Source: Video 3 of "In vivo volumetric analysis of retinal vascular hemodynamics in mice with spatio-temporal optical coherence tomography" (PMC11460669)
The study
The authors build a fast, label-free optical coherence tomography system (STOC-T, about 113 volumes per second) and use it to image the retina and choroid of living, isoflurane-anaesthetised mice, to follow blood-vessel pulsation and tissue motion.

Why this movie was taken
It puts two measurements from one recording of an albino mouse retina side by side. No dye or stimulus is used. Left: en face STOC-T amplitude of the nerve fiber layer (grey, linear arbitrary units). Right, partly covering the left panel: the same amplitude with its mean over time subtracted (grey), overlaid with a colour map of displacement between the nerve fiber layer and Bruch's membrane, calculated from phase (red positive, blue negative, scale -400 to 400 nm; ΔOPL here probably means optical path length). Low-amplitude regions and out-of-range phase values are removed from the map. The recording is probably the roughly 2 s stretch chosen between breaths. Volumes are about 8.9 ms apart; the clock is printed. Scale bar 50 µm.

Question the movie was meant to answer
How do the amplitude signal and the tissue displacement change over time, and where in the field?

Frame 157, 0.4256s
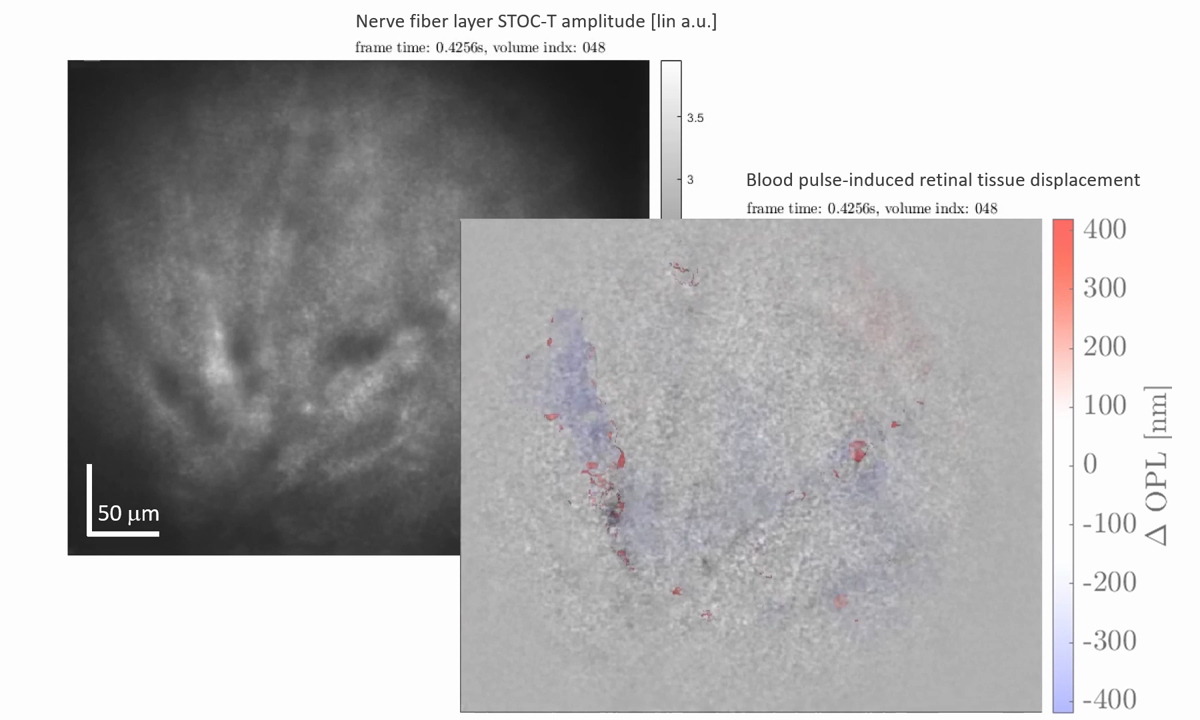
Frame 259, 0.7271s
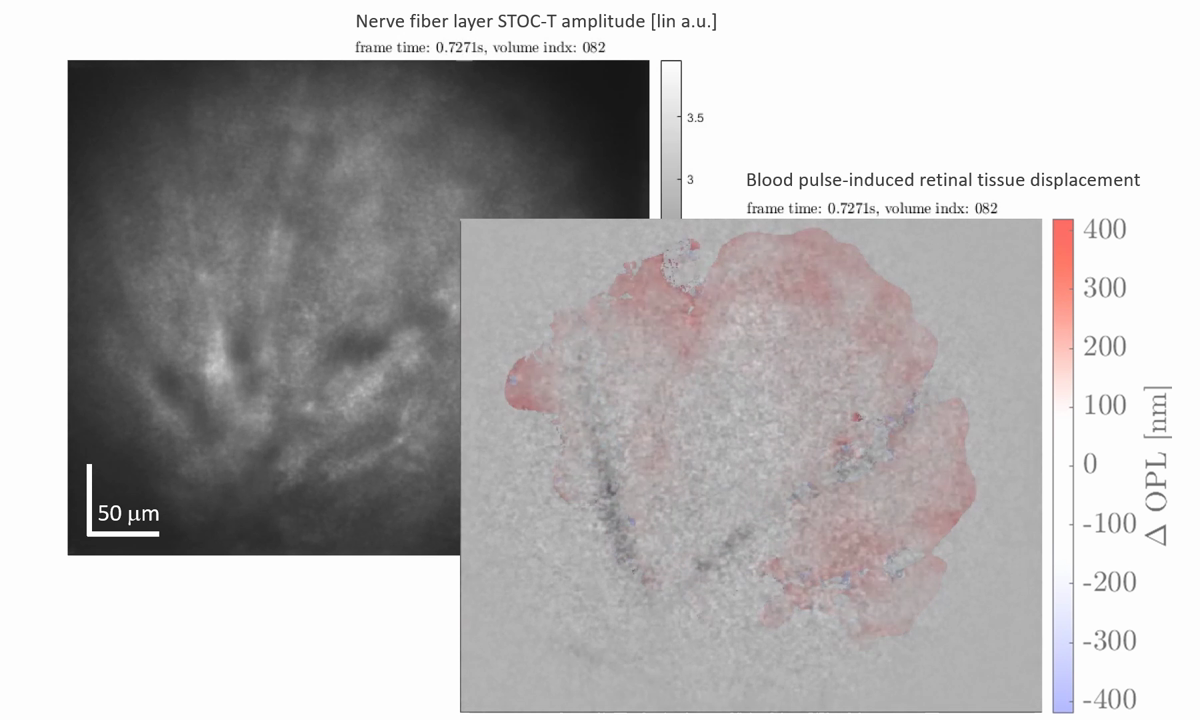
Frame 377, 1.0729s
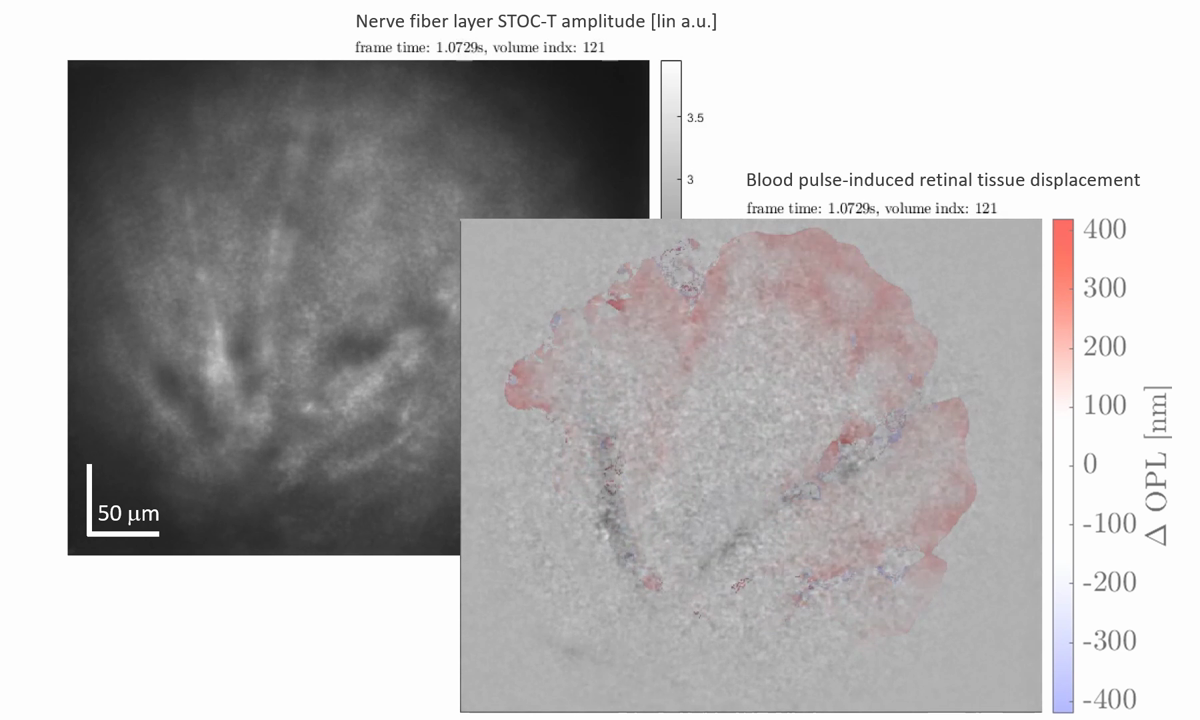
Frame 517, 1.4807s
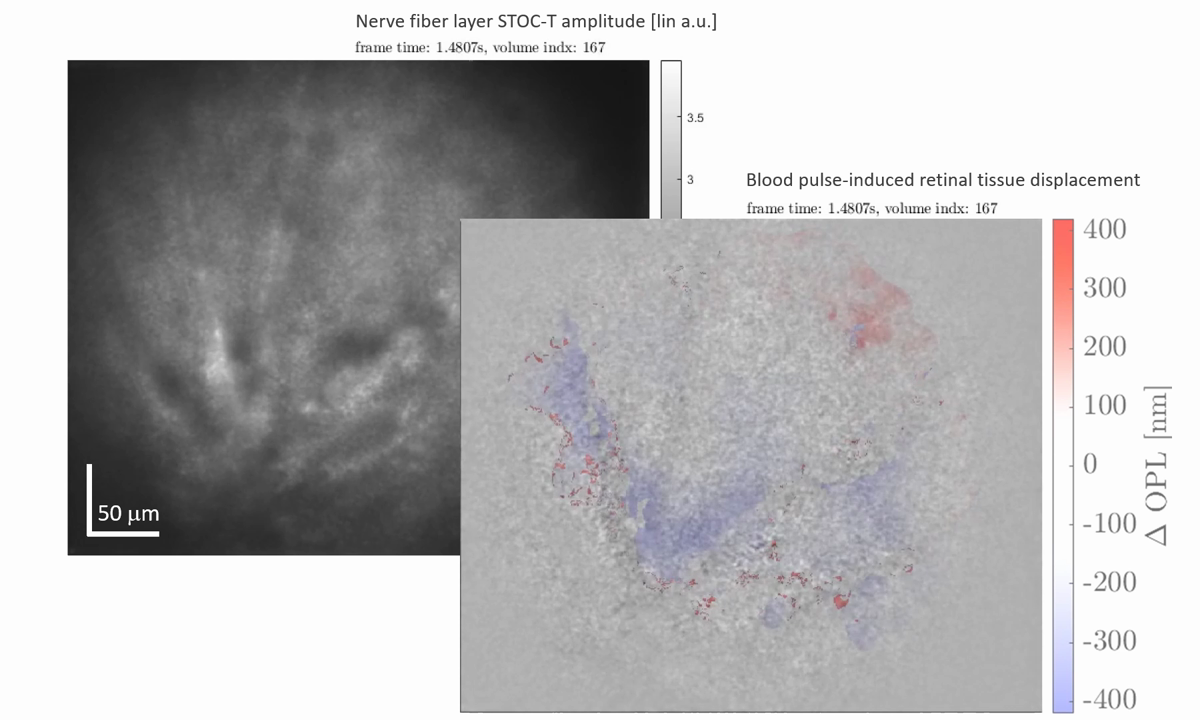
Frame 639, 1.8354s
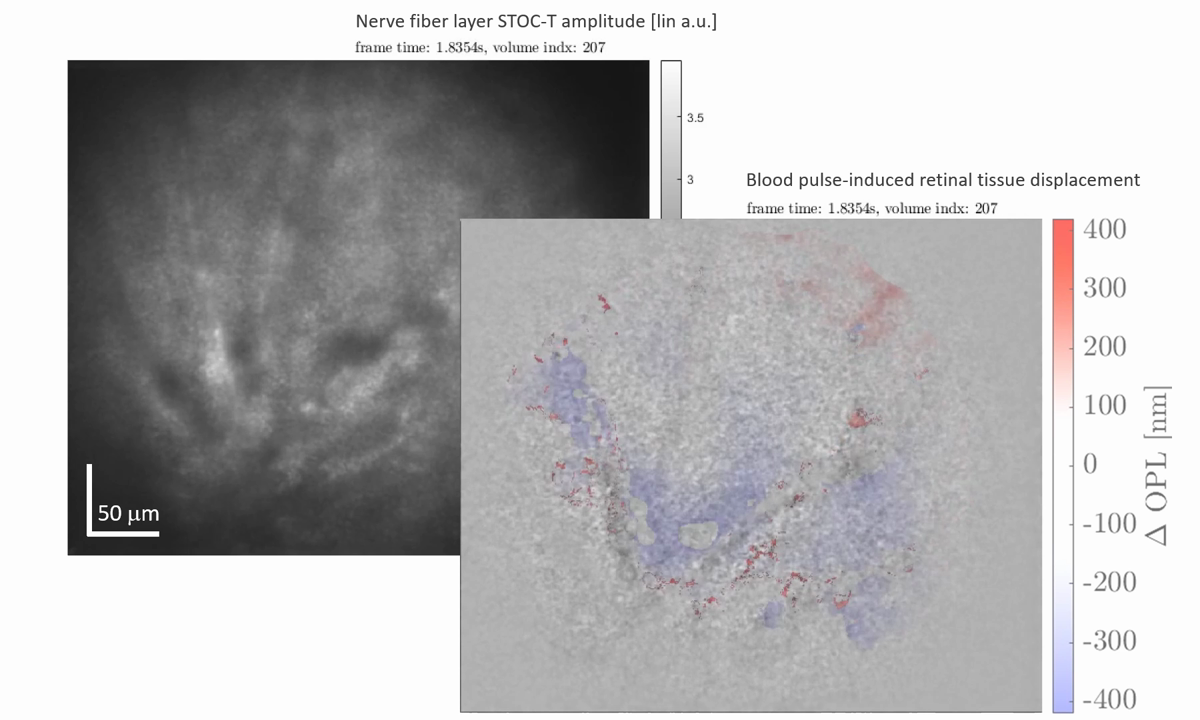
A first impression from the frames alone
A late-filling band follows its own vessel-like path, beside the scattering tracks instead of along them. Seen: early in each rise (near 0.293, 0.470, 0.638, 1.357 and 1.525 s) the outer left tissue and the tissue beside the other track are already positive, while this band is absent or weak. It is clear in the later stills of the beat (0.355, 0.523, 0.692, 1.578 and 1.747 s). It is narrow and continuous, joins the middle strip to the left track's inner flank, and does not coincide with the two tracks whose scattering pulses. The notes treat only its lower part, as a lag of about one volume. Inference: the whole band could mark a vessel that pulses later, such as a vein or an underlying choroidal vessel, or a compliant strip of tissue beside an artery. Its lower starting level could by itself delay its appearance above threshold.

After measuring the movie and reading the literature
Late-swelling band follows a vein-like retinal vessel
In one recording of a living mouse retina, a strip of tissue peaks about 5 to 19 thousandths of a second later in each heartbeat than tissue elsewhere, and it runs along a vessel whose own scattering signal also pulses late, most likely the vein-after-artery delay the authors already report at another vein in the same field.

What cannot be tested here comes first. The movie is a rendered colour map of one field in one mouse. It carries no flow direction, no depth-resolved phase and no choroid image, and the other two movies hold no displacement map. So the delay can be measured, but its cause is inferred.

The band is real and late. In early frames of a beat it is weak while other tissue is coloured, and it then fills. It peaks 15-19 ms after tissue beside the left track in 10 of 10 beats at all four band sites, and 7-12 ms after non-vessel tissue and after the gap between track and band, also 10 of 10. Other references are weaker: 9/10 to 10/10 on the right, 9/10 and 5-9 ms below the second track (3 ms, 7/10 at the top site without smoothing), and 8/10 for the far outer-left patch the first reader named, whose peaks are notched by out-of-range removal.

Some of the late appearance is display. The lower band starts lower, so its onset is 14-17 ms late while its offset is hardly late or even early. Peak time is nevertheless late, and clipping ordinary waveforms shifts them earlier, not later. The same method gives 18 ms at the authors' artery and vein boxes, where they report 15 ms.

The first reader contrasted the band with the scattering tracks. It avoids the two bright, early tracks, but follows a third, weak one, whose scattering is late in 24 of 26 rows. Placed by that scattering, not by displacement, the vessel axis is later than its left flank in 16 of 17 rows and its right flank in 13 of 17. A shifted-mask test agrees at p = 0.001-0.026 in eight of nine settings and 0.053 in the ninth. The fundus image shows a dark retinal vessel entering the field at the same place, and Fig. 5(d) gives this strip the late phase the authors assign to veins, without marking it.

The likely explanation is the first reader's own first suggestion, a vein. Evidence against a purely venous reading is that the largest motion in the lower half lies 10-34 px toward the artery, and that the lower V interior is equally late. Mixing of arterial and venous motion would explain this, as the authors propose for their own smaller delay; tissue compliance may add to it. Flow-induced phase error and choroidal motion remain open.

The phenomenon is known: the source paper states it for another vein here, and PMC8606136 showed it in three human subjects. What remains is a second instance along an unlabelled vessel in the same eye.

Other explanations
1. Display threshold or lower starting level: contributes, not sufficient. In the lower band half-height onset is +14.5 and +17.3 ms but offset +1.2 and -5.3 ms, so a good part of the late APPEARANCE there is baseline. Peak times remain +7 to +9 ms, and clipping reference waveforms at rising thresholds moves fitted phase earlier (right tissue -1.1 to -7.4 ms), the wrong sign. Sole cause: 0.04.
2. Flow-induced phase error over the vessel, or poor phase quality: modulation is strong (11-31 units) and local lag SD 0.3-0.7 ms at the four sites, against simple poor quality. A Doppler contribution to phase is untested. 0.07.
3. Underlying choroidal vessel: the fundus vessel and the nerve-fibre-layer strip argue against it, but displacement is relative to Bruch's membrane and no choroid image of this recording is shown. 0.05.
4. Viscoelastic lag of compliant tissue beside the artery: fits the lower ridge and the broad late V interior; does not fit the upper half, where lag peaks on the vein axis while the gap nearer the artery is 7.6-11.7 ms earlier than the band sites. Sole cause: 0.06; as a contributor more likely.

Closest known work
Nearest: PMC11460669 (source, opened): same recording, 15 ms artery-to-vein displacement delay, at a different vein. 
PMC8606136 (opened at passages): phase OCT in 3 human subjects; tissue expansion at veins delayed relative to arteries (onset 0.04-0.05 s, peak 0.15-0.35 s). Same phenomenon; human, line scans, slower heart. 
PMC8884196 (opened at passages): mouse retinal pulsatile displacement concentrated around large vessels; no vein-artery delay in the passages read. 
PMC11182162 (opened at passages): retinal venule flow peak lags arteriole by 2.7% of the cycle in healthy controls; flow, not displacement. 
PMC5562765, PMC10278619, PMC12710786, PMC10284541: seen only as search abstracts, not opened. 
Left as new: only that the displacement delay also follows the length of this second, unlabelled vessel, with an artery-side offset in its lower half.

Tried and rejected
First crop of the right panel was cut at the top and misaligned with the left by about 21 px; redone. Clipping as sole cause rejected by peak times and simulation. Outer-left patch is a poor timing reference (notched peaks). Half-height onset alone rejected as a lag measure. A site in the lower-right vein region was too noisy to use (+7.9±4.8 ms). The late-mask test weakens to p = 0.053 at the strictest setting. Band sites were chosen after seeing the maps, so the beat counts are not blind; the row-by-row axis test was added because it uses the scattering vessel, not the displacement, to choose positions.

